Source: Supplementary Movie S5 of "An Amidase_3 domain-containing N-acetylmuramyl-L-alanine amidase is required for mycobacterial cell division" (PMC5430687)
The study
The authors deleted the gene for Ami1 (MSMEG_6281), an enzyme that cuts peptidoglycan, in the rod-shaped bacterium Mycobacterium smegmatis, and compared growth and division of single cells with the wild type mc2155.

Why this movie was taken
It follows DivIVA, a protein important for polar elongation and cell shape in mycobacteria, in the Δami1 mutant. A companion movie shows the wild type. Cells carry DivIVA-rsEGFP (green) and grow in a microfluidic device with flowing Middlebrook 7H9 medium, imaged with a 100x objective. The red image shows the cells and surroundings; the paper does not say what it is for this movie (probably transmitted light shown in red). Single panel. The printed clock runs from 00:00 to 12:00 (hours) over 49 frames, which fits one image every 15 min. The green bar at the lower right is a scale bar without a printed length; it is 5 µm in the related figure.

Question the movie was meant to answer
Where is DivIVA in Δami1 cells as they grow over time, and how does its position relate to where the cells extend?

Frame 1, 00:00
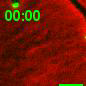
Mycobacterium smegmatis is a rod that builds new wall at its poles rather than along its sides. In other work, DivIVA (Wag31) gathers on the inner membrane at the curved cell ends and helps organise the machinery that adds peptidoglycan and the outer envelope layers there. The old pole usually elongates faster, and DivIVA also appears at the division site, which supplies the daughters' new poles. Separating those daughters requires hydrolases to cut the peptidoglycan that joins them, and Ami1 is one such enzyme. Without it, siblings might stay joined or wall growth might start at unusual places. The DivIVA-rsEGFP fusion can show whether any such growth begins where DivIVA has gathered.

At the start, most of the field holds no clearly resolved cell, leaving room for growth to enter. One compact, strong DivIVA focus lies at the top edge, just above the clock, against a short dark body that is probably the end of a rod. That fits a polar cluster, but too little of the cell is visible to tell old pole from new pole or septum. A fainter spot at the right margin may be a second focus. The dark oblique band nearby could be another cell or part of the device. Elongation cannot be judged yet.

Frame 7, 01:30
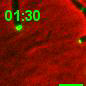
Two Δami1 rods extend into the open space, each with DivIVA gathered at its leading pole. In the upper rod the cluster stays compact at the tip for the whole 90 minutes, advancing steadily while the dark body lengthens behind it. This is what growth at a DivIVA-marked pole would look like, with new wall probably inserted just behind the tip. If the bar is 5 µm, the tip covers nearly 5 µm, or about 3 µm per hour, against about 0.6 µm per hour for a fast-growing *M. smegmatis* pole in other work (PMC6978421). Elongation or pushing by cells out of view may therefore contribute, and the frames have no fixed mark on the wall to separate these. On the same scale the rod is about 1.4 µm wide, roughly twice the wild type if that movie's bar is also 5 µm, so either the mutant is broad or distances here are overestimated.

The spot at the right margin is now confirmed as a polar cluster: a rod end follows it inward, more slowly, by about 1 µm. A faint DivIVA signal also appears along the oblique band by 01:30, making a cell more likely there; it could mark a septum or a side growth site, but must persist to count.

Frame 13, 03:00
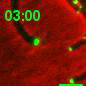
The upper Δami1 rod keeps extending with DivIVA at its leading pole, and its path now bends. The tip advances nearly 5 µm (taking the bar as 5 µm) in fairly even steps, while the body behind it lies along the track the tip has taken. That fits wall added near the DivIVA cap, although a flexible rod pushed from beyond the view could follow the same curve. The bend may come from flow, contact with the device or uneven polar insertion.

About 10 µm of this rod is now visible without a clear DivIVA band or side focus, though the clock hides part of it. This is long for *M. smegmatis*, so division or separation may be delayed.

The right-hand rod advances faster than before, about 2.5 µm, and a third enters below it from 01:45, also DivIVA-tipped. The oblique band now carries several shifting foci, so it probably holds crowded cells; none can be assigned to a septum or side growth site.

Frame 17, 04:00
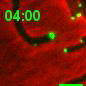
The upper Δami1 rod may be starting a second DivIVA site on its side. At 03:45 a faint focus appears on the outer edge of the bend, about 4 µm behind the tip, and it is still there at 04:00. In mycobacteria, an ectopic DivIVA cluster can precede a branch, but no bulge is visible yet, and an early septum or a neighbouring pole is not ruled out.

The leading pole keeps its strong cluster and advances about 3.5 µm in the hour. In the last 15 minutes the side focus moves forward by nearly the same amount, so its distance from the tip barely changes. If it is anchored to the wall, the front segment is mostly being pushed from behind; two images cannot exclude sliding of DivIVA itself.

The right-hand rod slows to about 1 µm. A focus on its upper edge enters with it, probably lateral or a neighbour's pole. The third rod's tip disappears behind the scale bar.

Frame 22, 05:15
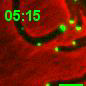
The upper Δami1 rod is now clearly elongating between its leading pole and the side DivIVA focus. The tip advances about 2.7 µm in 75 minutes while the focus moves only about 0.7 µm, so their separation grows from nearly 4 to 6 µm. If the focus is anchored to the wall, this supports insertion near the DivIVA-rich pole, with a smaller push from behind, and corrects the previous note's suggestion that the front segment was mostly pushed.

The side focus persists and strengthens, so DivIVA is probably accumulating there. It could be founding a branch, but no clear outgrowth is visible. From 04:30 a second, fainter focus appears farther back, toward the inside of the bend; it may be an early septum or another lateral site.

The right-hand focus now caps a dark body beside the lower rod, making it a neighbour's pole or a branch tip. Two more DivIVA-tipped rods emerge from the crowded band, and the third rod's tip clears the scale bar.

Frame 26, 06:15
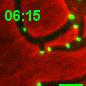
The upper Δami1 rod has grown a side branch at its outer DivIVA focus, which argues against a neighbour's pole there. The focus is still at the side wall at 05:30, lifts away by 05:45, and by 06:15 caps a stub nearly 2 µm long. DivIVA therefore preceded visible outgrowth by about two hours, then travelled at its tip, as expected if it helps recruit wall synthesis to an ectopic pole. A septal origin remains possible: in a companion movie of this mutant's septal region, a branch grows out from a mid-cell DivIVA site, one focus travelling at its tip while another stays in the parent. How losing Ami1 favours such sites is not shown; persistent uncut septal wall is one possibility.

The original pole keeps its strong cluster, advancing about 3 µm and veering past a neighbour's pole, so branching has not replaced polar growth. The inner-bend focus brightens, probably marking another lateral site, but forms no bulge. Its distance from the branch base barely changes while the segment ahead lengthens by about 2 µm, further evidence that growth is concentrated at DivIVA-capped ends. The other DivIVA-tipped ends also advance, by about 1.3–2.3 µm.

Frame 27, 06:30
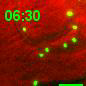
The Δami1 cells keep their DivIVA caps and probably continue polar elongation, though their bodies fade almost completely. Because this happens to all the cells at once while the DivIVA foci stay compact, a focus shift in the body image is far likelier than lysis; new septa or bulges cannot be judged here.

The DivIVA caps on the original pole and the side branch move about 0.8 and 0.7 µm outward (taking the bar as 5 µm), while the inner-bend focus hardly shifts. If that focus is wall-anchored, the parent segment stays nearly still, so both ends are probably growing at the same time, the branch as an additional pole rather than a replacement.

In the neighbouring lower rod, the tip and the focus behind it each advance about 0.5 µm and keep their spacing. Pushing or growth from behind would explain this, although the second focus may cap a separate cell. One interval with altered focus makes these small rates uncertain.

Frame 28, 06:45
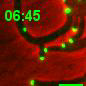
The Δami1 cells are still intact and growing: their bodies return to sharp contrast along the same paths, confirming that the fading at 06:30 was a focus shift and not lysis. The branch is now plainly continuous with the outer wall of the bent parent, forming a narrow stalk about 3 µm long with DivIVA at its end and no septum resolved at its base.

Its cap moves another 0.6 µm or so in 15 minutes (taking the bar as 5 µm), much like the cap on the original pole at about 0.8 µm, while the inner-bend focus again hardly shifts. The rate of the last interval is therefore sustained at both ends, consistent with two active growth poles on one cell. The inner-bend cluster still has no outgrowth, so DivIVA accumulation alone has not yet made a branch there.

The neighbouring lower rod's DivIVA-marked tip now lies against the branch and advances only about 0.3 µm. Contact may be hindering it, though one interval cannot establish that. The lowest rod, in open space, advances about 0.6 µm.

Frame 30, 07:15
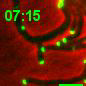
The branched Δami1 cell keeps growing from both DivIVA-capped ends, but its neighbours now appear to be pushing it. The original pole advances almost 2 µm in 30 minutes (taking the bar as 5 µm), curling back until its cap nearly merges with a neighbour's focus. The branch lengthens by only about 1 µm, slower than before.

The lower neighbour's tip, pressed against the branch, moves about 0.6 µm; the branch base and bend shift the same way, and the inner-bend focus moves with them by about 0.5 µm. Contact therefore probably slows that tip while displacing the whole branched cell. The lowest rod, unobstructed, gains about 1.7 µm.

The focus behind the blocked tip advances about 1 µm, closing their spacing, so it more likely caps a separate pole or branch than marks fixed wall on that rod. A faint focus on the rod's opposite edge persists from 07:00, perhaps a new side site or septum; no bulge is visible there. Two foci also appear along the lowest rod at the right margin, origin unresolved.

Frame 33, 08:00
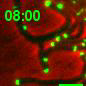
The blocked Δami1 rod escapes by turning its growing pole. Its DivIVA cap slides along the branch, and the rod now bends almost at right angles behind it. The tip covers about 2.2 µm in 45 minutes (taking the bar as 5 µm), so contact slowed it only briefly. The branch base shifts little, suggesting the push has eased.

The focus on this rod's opposite edge brightens and spreads across its width while moving only about 0.3 µm. DivIVA is probably accumulating at a septum or side site. If it is wall-anchored, the lengthening stretch ahead again supports growth near the pole.

The branch gains nearly 2 µm and curves slightly, while the parent's inner-bend focus still forms no bulge. The nearly merged foci separate: one, probably the original pole, curls onward by 2–3 µm, although their identities are uncertain. At the right margin, another DivIVA-capped end extends from near the lowest rod toward the rod above. It may be a second branch, but its base is hidden.

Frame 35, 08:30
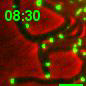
The branched Δami1 cell is probably starting a second side outgrowth, on the inside of its bend. The DivIVA cluster waiting there since about 04:30 moves steadily away from the wall into the open loop, by about 0.6 µm (taking the bar as 5 µm), while a fainter focus farther back on the parent stays almost still. This resembles the first branch just before its stub appeared, but no separate stalk is resolved. If it grows out, this site waited about four hours, so DivIVA accumulation does not set the timing alone.

The leading cap, probably the original pole, curls on by about 1.8 µm. The first branch gains about 1.1 µm and its cap nearly touches the lowest rod.

The DivIVA-capped end at the right margin reaches the rod above and overlaps its edge focus, explaining some of that focus's brightening. Three foci between branch and neighbour move toward the branch by about 2, 1.4 and 0.9 µm. They trace back to three ends that lay apart at 05:15, two on rods from the crowded band and one beside the lower rod, so they are separate poles now funnelled into one gap.

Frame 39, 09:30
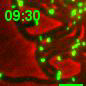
The branched Δami1 cell now has a second side branch. The DivIVA cluster on the inside of its bend travels about 2 µm into the open loop (taking the bar as 5 µm), and a dark stalk joins it to the parent by about 09:00, supporting the tentative reading at 08:30. DivIVA again preceded outgrowth and stays at the advancing tip. The cap assigned to the original pole still curls on by nearly 4 µm, so the new branch has not visibly stopped the older pole.

A new DivIVA site also forms on the parent close to the base of the first branch. It is faint at 09:15 and by 09:30 is a short band lying across the rod, as an early septum or another lateral site would look.

Contact steers growth more than it stops it. The first branch meets the lowest rod and turns along it; the formerly blocked rod's cap advances about 3 µm and almost merges with the branch cap. The three neighbouring poles turn down beside the branch in single file, each moving about 3 µm at similar spacing. They have separate origins, so the even spacing probably reflects parallel rods growing and being pushed together. Crowding probably also bows the branch outward.

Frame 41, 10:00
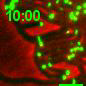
The second side branch of the Δami1 cell keeps growing as a real pole: its stalk lengthens along the inside of the loop, and DivIVA stays at the tip as it advances about 1 µm (taking the bar as 5 µm). The loop narrows, partly because neighbouring cells and the far arm of the parent shift toward it by 0.7–1 µm, so growth in the crowd probably displaces whole cells.

The two nearly merged caps at the lowest rod separate. One advances almost 2 µm and the other about 1.3 µm, so they are distinct ends that slide past each other, though which is the first branch is uncertain.

Beside that branch, the three neighbouring poles move on together, the front two by about 1.3 µm and the rear one by about 1.8 µm, which brings it up against the DivIVA band near the branch base. The band itself hardly moves and brightens across the parent's width, so DivIVA is probably accumulating at a septum there. Another DivIVA-capped end crosses the gap from the far side by more than 2 µm and stops close to the front pole; that is fast enough for pushing to add to growth. The lowest rod's cap leaves the view by 09:45.

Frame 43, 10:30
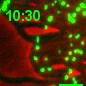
The crowded Δami1 cells now move largely as a group, while the second side branch keeps growing at its DivIVA-capped tip. Its cap advances about 1 µm along the loop (taking the bar as 5 µm), mostly after 10:15. The nearby focus beside the parent's far arm shifts mainly across the loop, so simple carriage of the whole cell cannot explain this. The loop flattens further as that arm closes in.

Beside the first branch, the three neighbouring poles move 0.8–1.2 µm outward and down with nearly constant spacing, and the cells' free edge bulges outward with them. Growth behind is probably displacing them together. The rear pole draws clear of the DivIVA band near the branch base, which again hardly moves and still lies across the parent's full width, as a septum would. The end that crossed the gap stays facing the front pole, about 1.5 µm away, and the gap near the lowest rod also closes.

Behind this edge, a faint focus strengthens. DivIVA is probably accumulating at a septum or side site, but no outgrowth is resolved. Farther into the crowd, tight foci separate by about 0.6 µm, consistent with elongation between them or with separate cells sliding apart.

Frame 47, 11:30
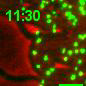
The branched Δami1 cell resolves the DivIVA band near its first branch base into two foci. The band, in place for two hours across the parent's width, lengthens by 11:00, shows two foci by 11:15, and these lie about 1.6 µm apart by 11:30 (taking the bar as 5 µm). They part across the rod, the inner one reaching the open loop while the outer one stays. In a companion movie of this mutant's septal region, a mid-cell DivIVA site resolves the same way and its outer focus leads a side branch, so a septum-derived branch is plausible here; two new poles slipping past each other after division would also fit. Another cluster beyond the loop also resolves into two.

The cap assigned to the second branch advances nearly 2 µm, and cell bodies now almost divide the loop.

The three neighbouring poles beside the first branch no longer move in step. The front one turns inward by about 1.4 µm, closing on the end that faces it, while the gap between the other two widens by about 0.7 µm, so these separate rods slide relative to one another. The focus behind this edge brightens almost in place, confirming DivIVA accumulation without visible outgrowth.

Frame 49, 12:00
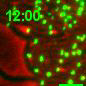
The Δami1 cells keep expanding as a crowd, with DivIVA-marked ends also moving independently. The free edge bulges outward by roughly 1–1.5 µm (taking the bar as 5 µm), and foci deeper inside shift the same way by about 0.6–1 µm, so growth behind probably displaces whole cells.

The two foci from the split band separate steadily from 1.6 to 2.8 µm, so the site is no longer a closed septum. The inner one moves about 2 µm with the remaining loop space, with dark cell body behind it; it may cap a septum-derived branch or a daughter's new pole. The outer arm moves almost as far, so much of this travel may be carriage by the crowd rather than growth.

Near the lower end of the edge, two facing caps stay together until 11:45, then part from 1 to 2 µm as one retreats into the gap behind it, against the general flow. They arrived from opposite sides and met about 10:00, so this is not sibling separation. A pole would not normally shorten like this, so its cell was probably shoved or slipped back.

The focus behind the edge moves with its neighbours, still without outgrowth. Thus DivIVA preceded both clear branches, but accumulation alone did not guarantee one.

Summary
In mycobacteria, DivIVA gathers at cell poles and septa and helps organise new wall synthesis, while hydrolases such as Ami1 cut the wall between daughters. In this movie, Δami1 rods entered an almost empty field from 00:00 to 05:15 with DivIVA at their leading ends. The upper rod bent as it lengthened. A side focus appeared on the outer bend at 03:45, left the wall by 05:45, and capped a stub by 06:15. This branch grew while the original pole also advanced. A second focus, on the inner bend from about 04:30, began moving outward by 08:30 and capped another branch by 09:00–09:30. A third site, a septum-like band near the first branch base, appeared at 09:15 and resolved into two foci by 11:15.

Neighbouring tips turned along obstacles, and from about 07:15 growing cells probably displaced one another. Three poles that lay apart at 05:15 were funnelled into one file beside the first branch. By 12:00 the field was crowded with DivIVA foci. Faint septa could be missed, so the extent of any division or separation defect remains unknown.

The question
The movie answers this partly. DivIVA sits at advancing tips and at side-wall or septum-like sites, two of which became clear branches. Between 04:00 and 05:15, the distance from the tip to the side focus grew from nearly 4 to 6 µm (taking the bar as 5 µm, which may overestimate distances), while from 04:30 the focus itself hardly moved. This supports extension near the pole if that focus was wall-anchored. Frames from 03:45 to 06:45 show DivIVA preceding and then capping the first branch; those from 04:30 to 09:30 show the same for the second. In the wild-type companion movie DivIVA marks poles and division sites, and no clear side branch is seen before crowding. Wall insertion was not labelled, pushing adds to movement, and crowding blurs many identities after about 09:30. The movie alone cannot show that DivIVA causes branching or that Ami1 loss is responsible. Other work reports lateral branching and separation defects in *M. smegmatis* lacking Ami1, though an independent study did not confirm the atypical division (discussed in PMC7694207).

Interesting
First, DivIVA waited about two hours before the first outgrowth but four before the second. A further step, such as local wall cutting or recruitment of synthesis enzymes, may set the timing. Branch sites may begin as septa that cannot be cut: the late band here spans the rod before splitting, and a companion movie of this mutant shows a branch leaving a mid-cell DivIVA site. The delays are fairly certain, the cause is a guess. Imaging DivIVA and FtsZ with a fluorescent D-amino acid and restoring Ami1 inducibly would test it.

Second, the original pole kept advancing while the first branch grew, so new poles did not visibly silence the old one. I am confident until about 07:00, less so after its cap met a neighbour's. Pulse-chase wall labelling and cap intensity measurements in isolated branched cells would show whether poles compete for DivIVA or synthesis capacity.

Third, the blocked rod's tip turned along the branch by 08:00, keeping its DivIVA cap. Contact may bend the rod passively or make polar insertion uneven. The turn is clear, the mechanism is not. Microfabricated barriers with wall labelling, including wild type, could distinguish them.

